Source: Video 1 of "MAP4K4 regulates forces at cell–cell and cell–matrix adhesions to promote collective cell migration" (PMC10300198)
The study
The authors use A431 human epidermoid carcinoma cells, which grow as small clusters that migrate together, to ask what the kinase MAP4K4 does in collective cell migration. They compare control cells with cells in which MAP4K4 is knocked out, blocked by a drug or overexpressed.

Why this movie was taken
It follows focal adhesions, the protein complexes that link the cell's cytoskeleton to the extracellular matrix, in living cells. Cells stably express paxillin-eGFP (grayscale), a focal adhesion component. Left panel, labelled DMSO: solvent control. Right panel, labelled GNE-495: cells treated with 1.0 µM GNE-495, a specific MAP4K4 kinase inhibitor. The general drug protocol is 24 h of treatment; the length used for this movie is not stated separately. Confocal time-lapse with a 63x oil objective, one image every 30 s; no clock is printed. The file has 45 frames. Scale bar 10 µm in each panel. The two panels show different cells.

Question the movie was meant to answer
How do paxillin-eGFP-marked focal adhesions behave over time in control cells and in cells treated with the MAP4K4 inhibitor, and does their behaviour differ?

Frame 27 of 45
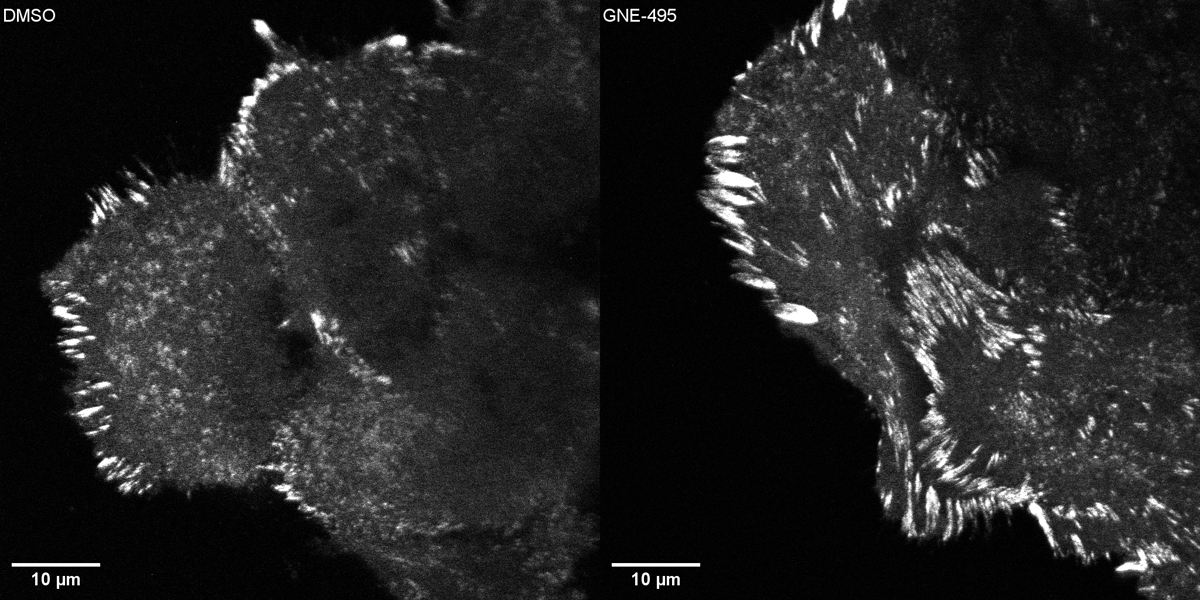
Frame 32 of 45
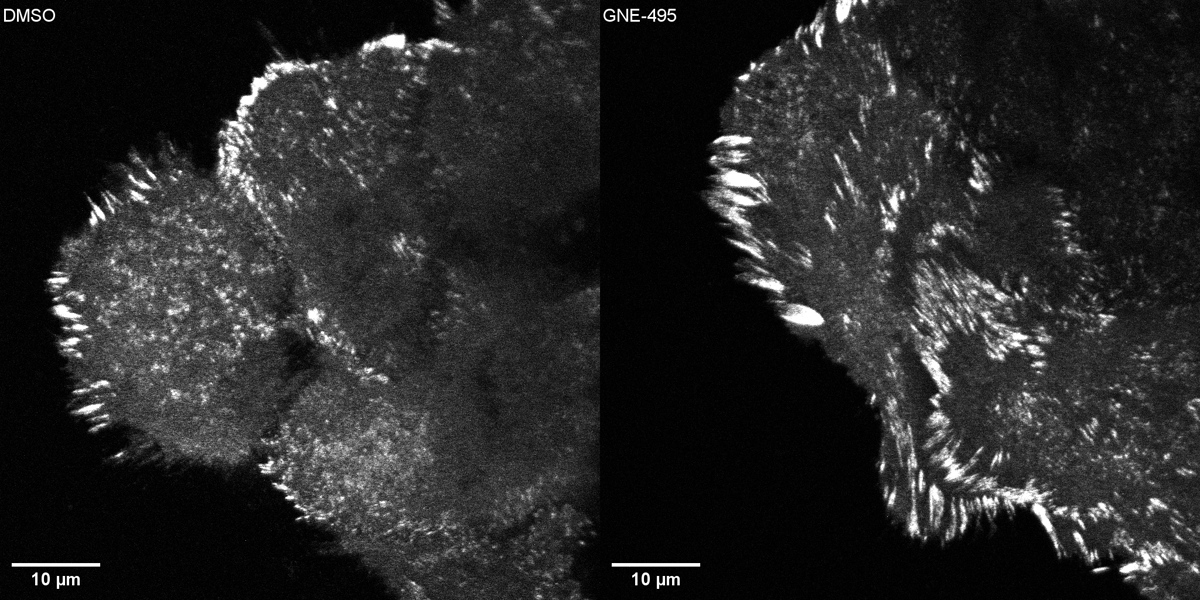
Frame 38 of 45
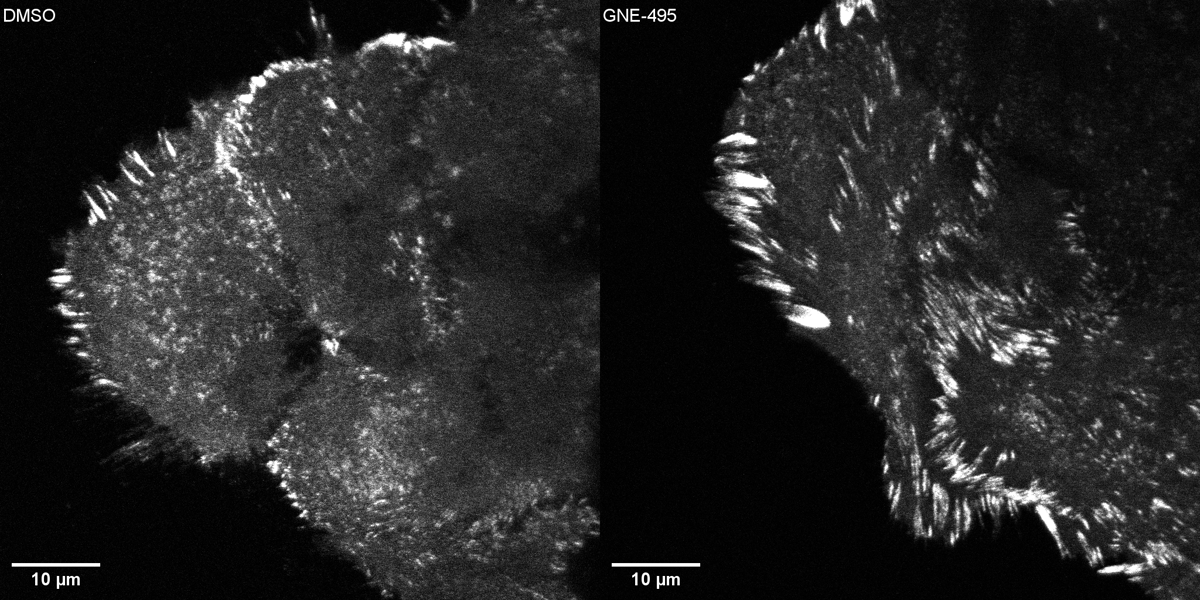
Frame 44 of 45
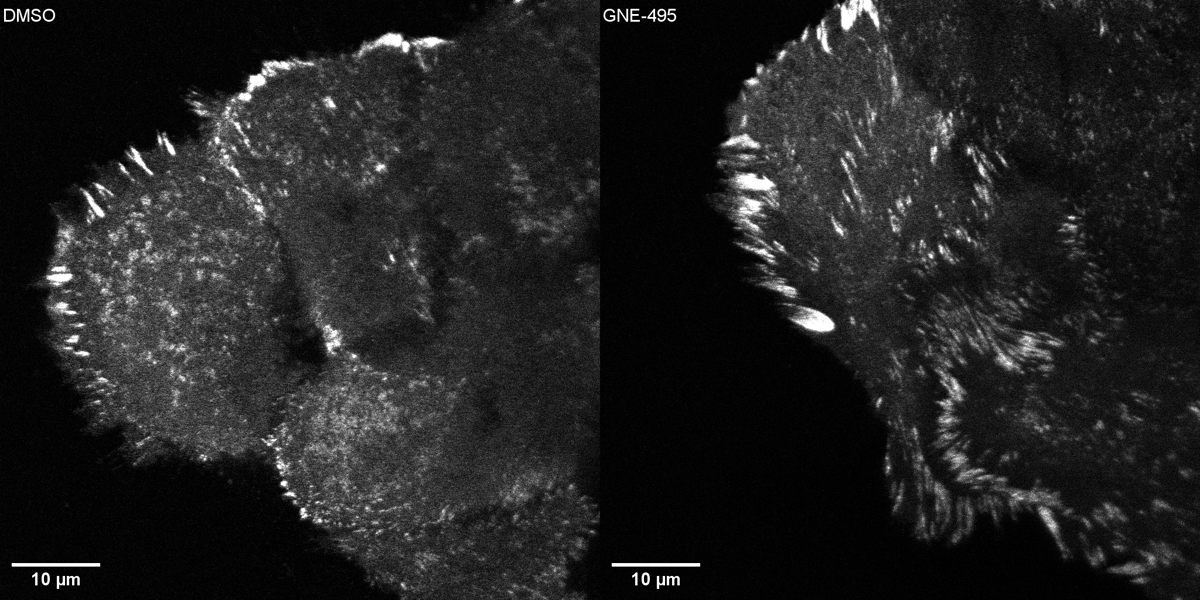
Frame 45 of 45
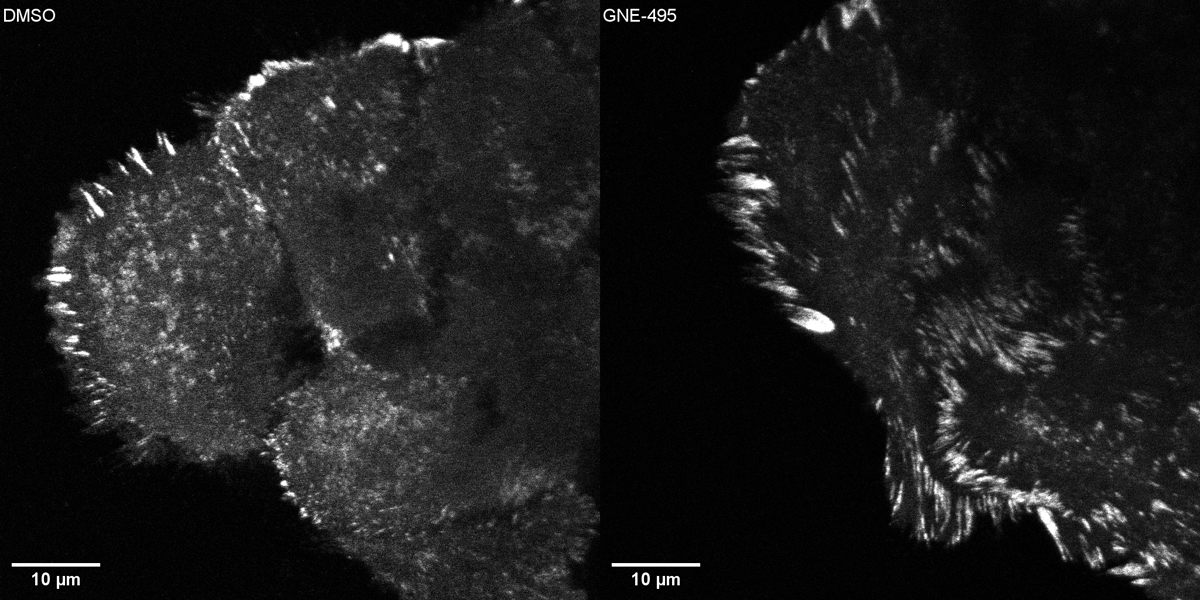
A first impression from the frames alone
Transient paxillin arc borders a puncta-free, curved domain inside the left cell's footprint, possibly a neighbour's cryptic lamella sliding under it. Frames: around frames 31-32 the short streak in the gap gives way to a thin arc. Below the arc lies a smooth, uniformly grey area without the basal paxillin puncta that fill the rest of the left cell. By frames 36-37 part of the arc is a comb of short parallel streaks. It weakens at 38 and is gone by 39-41, when puncta again occupy much of the area. The left cell's lower margin and outer flank withdraw in the same period. Known: cells in epithelial sheets can extend cryptic lamellipodia beneath neighbours. Inference: the lower cell may briefly underlap the left cell, displacing its matrix contacts, with the arc marking the front of one cell or the other. The notes read it only as local spreading. If underlap is right, control cells compete for matrix within the cluster. A lifted part of the left cell's own base is an alternative.

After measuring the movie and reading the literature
Brief adhesion row edges a lasting smooth patch
In one control cell, a row of small adhesions appears for about four minutes along a smooth, adhesion-free patch that was there long before and stays afterwards, so the timing does not support a neighbour briefly sliding underneath, although which cell made the row cannot be proved.

One event, in one control cell, cannot be assigned to a cell with certainty: every cell carries the same marker and only one plane was imaged. The test that matters, two-colour mosaic cells or z-stacks, cannot be run here.

In the DMSO cluster the left cell meets an upper lobe and a lower cell at a small dark cleft. The first reader saw a brief paxillin arc beside a smooth patch and suggested that a neighbour had slid under the left cell.

The arc is real. Contrast at its position rises about five-fold from frame 28 to 32-37 and falls by 39-44, while puncta elsewhere change little, so refocusing does not explain it. It begins as a line touching an older streak in the cleft and resolves into a comb of short streaks.

The timing of the patch was misread. Its core lacks puncta in 24 of 24 frames from 22 to 45, and was already poor in them from about frame 10. It is not refilled at 39-41; only its lower rim regains some. What changes is the strip above it, which gains puncta in frames 28-32. Contacts were missing first, and the arc came with a gain of contacts. The lower margin was withdrawing before the arc.

A dark slit separates the patch from the lower cell in 10 of 10 sampled frames. Another, just above the arc, separates the left cell from the upper lobe in 24 of 24 frames. My preferred inference is that the left cell's base partly re-attached and that the arc is its new internal edge. I give this about 50%.

Several measurements limit it. Filling from the left cell's side is clear in only one of three row bands; in another, dots rise early on the upper-lobe side. The patch border does not follow the left cell's flank after frame 20. The refilled strip empties at 36-37 while the arc remains. The arc touches the upper lobe's junction spot at frame 31. A process from the upper lobe therefore keeps about 18%, and the lower-cell underlap about 8%.

Lasting smooth areas are also visible in the DMSO upper lobe and at two sites in the GNE-495 panel, so the patch alone is unremarkable. No drug effect is claimed. Fig S3, the figure for this experiment, shows outer edges and turnover only. Cryptic lamellipodia are already shown by two-colour overlap in MDCK sheets (PMC8784505); this movie does not show one. Interest is low.

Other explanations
1. Lower cell's cryptic lamella under the left cell (the first reader's proposal), about 8%. For: adjacent cell; lower margin withdraws. Against: slit in 10 of 10 sampled frames, no front seen advancing from it, patch about 20 frames older than the arc and unchanged afterwards. Not excluded: a join outside the focal plane.
2. Process of the upper lobe under or along the left cell, about 18% (raised). For: continuity at frame 31; early dots on its side at y265-300; its slit is shallow (minimum above 0.60) at y265-300 in frames 27-30 and 34-39, 10 of 24. Against: slit deep just above the arc in 24 of 24 frames.
3. Ventral adhesion wave (as PMC3206032), about 6%. For: paxillin arc; strip empties behind it at 36-37. Against: stays at y about 335 and becomes streaks.
4. Focus alone, about 3%. For: brightness shifts at 27-29. Against: control regions flat. Focus could still make an unattached base look grey.
5. Nucleus or organelle pressing on the base, about 5%. For: smooth upper-lobe area has the same contrast (0.06-0.08). Against: strip-shaped along the margin earlier.
6. None of these, about 10%.

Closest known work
Nearest opened: PMC8784505 (opened), cryptic lamellipodia in MDCK sheets seen as overlap of two LifeAct colours. Same: basal protrusions inside a collective. Differs: overlap shown directly there, not shown here; no paxillin arc in the passages read. What is left as new: only a single description of a paxillin comb at the rim of a lasting adhesion-poor patch near a three-cell cleft.
PMC3206032 (opened in passages): ventral waves recruiting paxillin; those propagate, this arc stays put.
PMC10300198 (source, opened in passages): adhesion turnover in A431 clusters, shown at outer edges.
PMC7810754 (opening only): basal lamellipodia sealing under an extruding cell; no extrusion seen here.
PMC10173786 (opening only): lamellipodia-like protrusions at MDCK junctions.

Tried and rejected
Shared movement of patch and left cell: rejected as evidence (r 0.02 in frames 21-45, 0.07-0.08 frame to frame).
Simple left-to-right filling: clear in 1 of 3 row bands, mixed in 1, near-simultaneous in 1.
Refilling of the core at 39-45: not found; the same measure detects refilling in the strip and arc rows.
Lower-cell front: none seen. First slit profile along a fixed line gave only a weak dip, and at frame 45 none; the aligned search with a null is deeper in 10 of 10 frames, but seeking a minimum biases toward dips, hence the null.
GNE oval contrast 0.06-0.09 at frames 4-28 rises to 0.15-0.18 at 36-43; the fixed box no longer fits or puncta enter, not resolved.
A printed 'noise floor' was contaminated by the DMSO label and not used.
Limited literature search found no matching case.

